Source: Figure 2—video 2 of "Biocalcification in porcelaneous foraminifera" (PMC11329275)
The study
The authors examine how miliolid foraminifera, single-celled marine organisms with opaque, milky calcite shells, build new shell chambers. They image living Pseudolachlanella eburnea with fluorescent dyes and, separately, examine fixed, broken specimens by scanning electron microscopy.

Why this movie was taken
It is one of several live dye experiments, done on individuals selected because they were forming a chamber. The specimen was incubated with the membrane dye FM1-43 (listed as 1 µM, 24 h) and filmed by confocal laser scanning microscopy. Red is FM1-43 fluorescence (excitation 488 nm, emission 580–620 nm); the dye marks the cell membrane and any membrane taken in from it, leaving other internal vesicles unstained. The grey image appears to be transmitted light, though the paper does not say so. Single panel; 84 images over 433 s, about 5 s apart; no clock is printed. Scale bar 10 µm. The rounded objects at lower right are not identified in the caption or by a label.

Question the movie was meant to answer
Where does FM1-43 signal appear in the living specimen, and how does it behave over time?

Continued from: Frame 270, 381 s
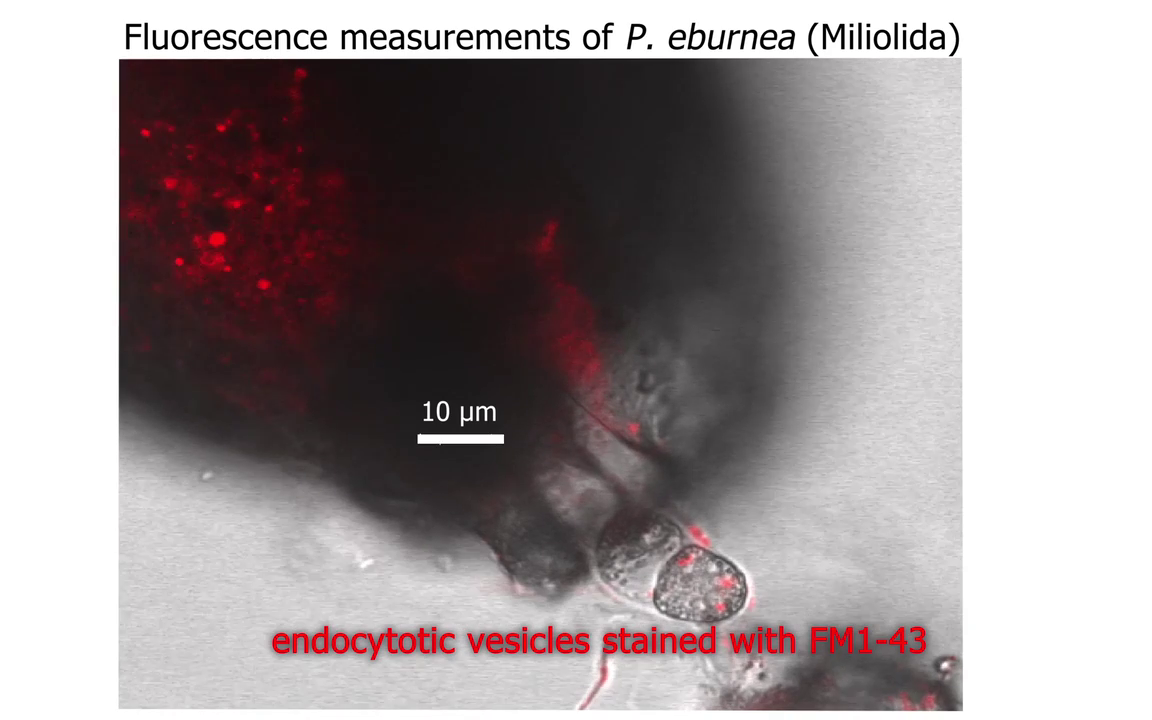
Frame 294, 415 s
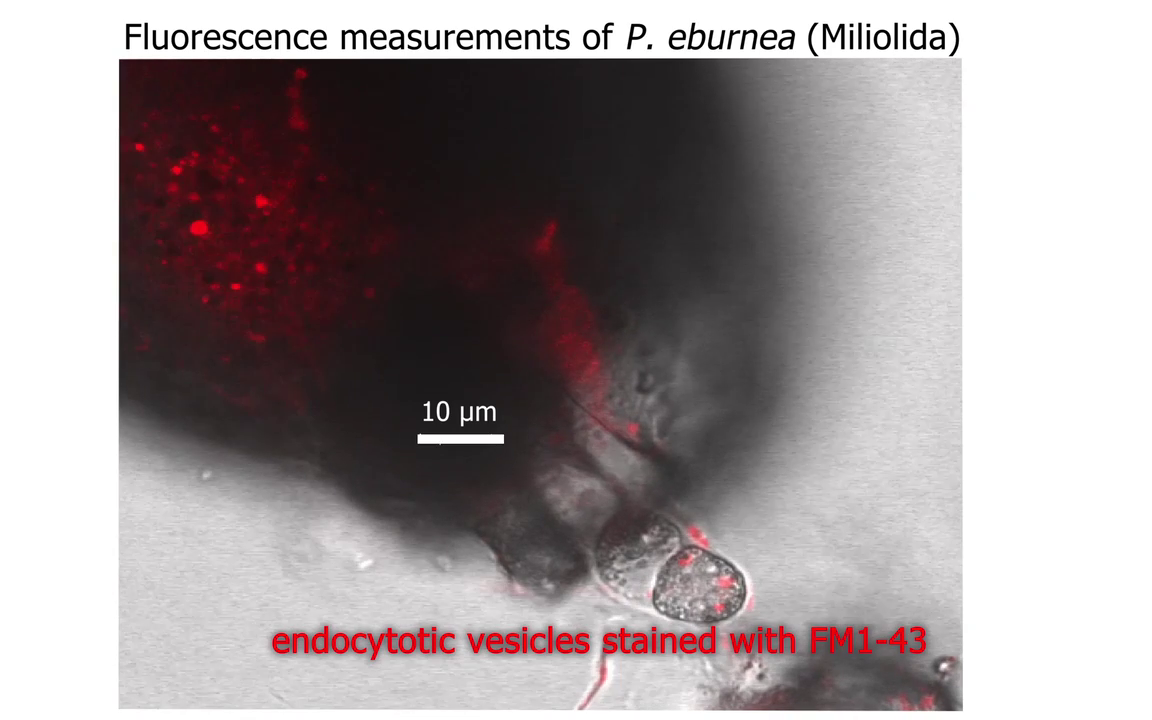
The cytoplasm's return toward the strand side ends, giving way to a slow turn and then a local run deeper into the shell. If identities hold, the large FM1-43-labelled body moves about 1.8 µm partly strandward by 392 s, swings back by a similar distance at 398 s, and nearly stalls. By 415 s it moves almost 3 µm away from the strand (roughly 0.3 µm/s), while a smaller body on its strand side shifts only about half as far. This fits a reversing, sheared stream, though cargo changing direction on tracks remains possible.

The ragged membrane cluster stays about 2 to 3 µm from the large body until 409 s, then is no longer recognisable. They were probably carried together, with the cluster dispersing or leaving focus afterward; fusion is not shown. A dark gap appears to accompany them until 409 s, consistent with an unstained organelle or vesicle in the same flow.

A small compartment reaches the strand-facing margin, without crossing. The upper beads and strand stay fixed.

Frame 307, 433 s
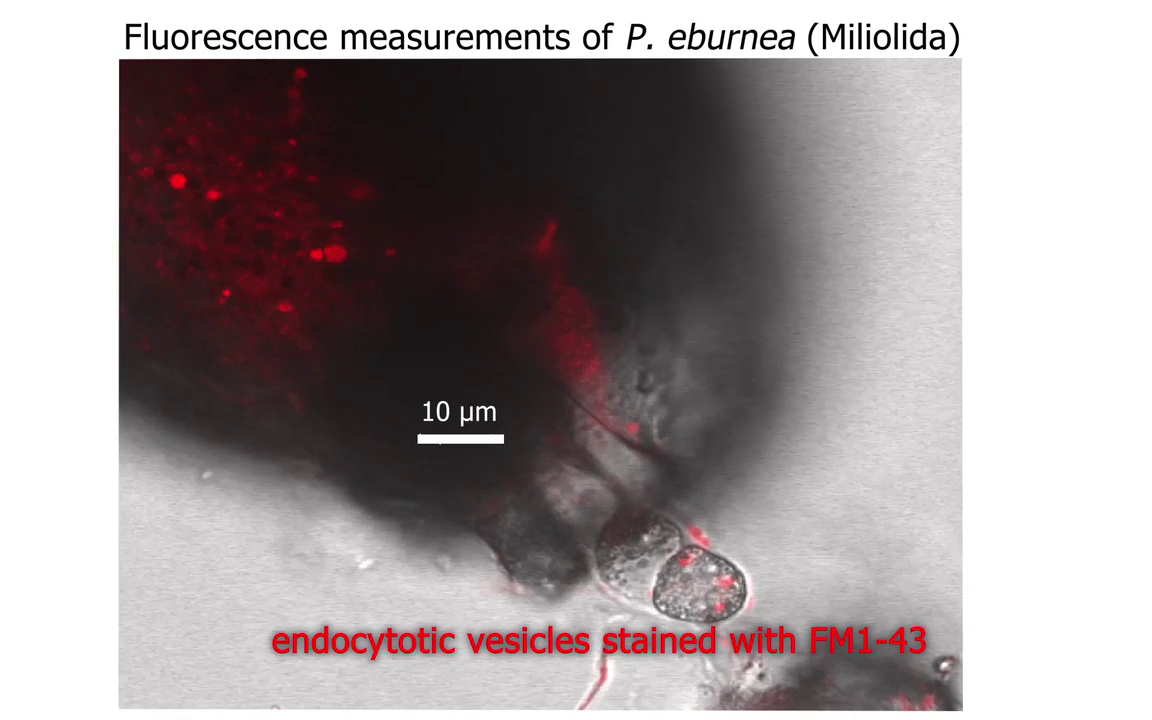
The cytoplasm ends the movie in another coherent run away from the strand, extending the local one at 415 s. If identities hold, the large FM1-43-labelled body travels about 3 µm by 425 s and 3.5 µm more by 433 s (near 0.4 µm/s). A neighbour takes a similar course at roughly 0.6 µm/s, while a compartment nearer the shell edge shifts only about 1 µm in the last update, again fitting a sheared stream.

A labelled body about 2.5 µm wide appears at the strand-facing margin by 425 s with a small companion, then both move inward about 3 to 4.5 µm. They probably rose into focus; crossing from the strand is not seen. At 433 s the signal between them dips but stays well above the surrounding haze. They may therefore be touching or overlapping in depth, while their two distinct peaks give no sign of completed fusion. Unstained round gaps remain abundant.

Over seven minutes, the cell repeatedly redistributes labelled, probably endocytosed membrane in reversing streams beside fixed upper beads and strand. Fresh uptake, vesicle contents and delivery to a calcification site remain unshown.

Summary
This foraminifer carries FM1-43-labelled membrane through its shell in cytoplasm that keeps moving and reversing. At 0 s, after the listed 24 h incubation, the cytoplasm already holds many labelled compartments, mostly 1–2 µm wide, in a faint haze among unlabelled round gaps. They are probably endocytic, including older recycling or digestive compartments.

The large labelled body retreats into the shell by 57–74 s and returns toward the strand by 91 s. Inward runs follow at about 133–194 s, 330 s and 415–433 s, with a longer strandward run at 347–381 s. Between them, movement slows or becomes mixed. At about 194–219 s a large unlabelled region travels through the cytoplasm while labelled bodies near the beaded row stall or go the other way. If identities hold, labelled bodies mostly move at 0.1–0.6 µm/s, often unequally, as in sheared streams. Streaming inside the shell is known in another foraminifer (PMC5094710), and microtubules carry organelles in others; the tracks and motors here are unseen.

Compartments also brighten, fade and reshape, probably largely by crossing the optical section. The upper beads and outer strand stay fixed, so the motion is internal.

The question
The movie answers this partly. FM1-43 signal lies in many compartments and a haze within the cytoplasm, in a beaded row, in the outer strand and thread, and in a very faint band between cytoplasm and strand (0 s, repeated at 433 s). It also marks spots on the unidentified rounded bodies. The internal compartments move and reverse within tens of seconds (57, 74, 91, 381 and 433 s), while the beads and strand stay in place.

Location in this section and movement are clear. Endocytic origin is inferred from the dye's properties; uptake is never seen. Shell scatter and focal changes limit tracking. Only 52 distinct images appear where 84 are described, so the gaps between them, and all speeds, are uncertain by a factor of up to about 1.6. Seawater content, fusion and delivery to a calcification site are not shown.

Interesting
1. Cytoplasm near the beaded row sometimes outruns deeper cytoplasm in both directions (330, 381 s), while the upper beads stay fixed. It is not always the fast side: at 202–211 s the quickest movement is on the shell-edge side. A stationary cortex may border a reversible stream. Reversal: fairly sure; cortex: a guess. Test with faster volumetric imaging, a microtubule probe, and separate microtubule and actin inhibitors.

2. An unlabelled region about 8 µm wide, probably entering from deeper in the shell at 194 s, follows a curved path toward the shell edge through 202, 211 and 219 s at nearly constant area, then fades by 236 s. That favours one discrete body over a gap between streams: moderate confidence. It could be a nucleus, a large vacuole or an engulfed alga; a companion movie of this species shows chlorophyll-bearing bodies in the cell. Test with a live DNA dye, chlorophyll autofluorescence and a membrane-impermeant fluid dye, imaged in volume with FM1-43.

3. Some labelled bodies stay close without visibly merging: two lobes at 296–330 s, probably still paired but dimmer at 338–347 s, and a neighbouring pair at 433 s. They may be tethered vesicles, stalled fusion or fission, or chance neighbours. Proximity: sure; tethering: low confidence. Test with fast three-dimensional tracking and correlative electron microscopy.

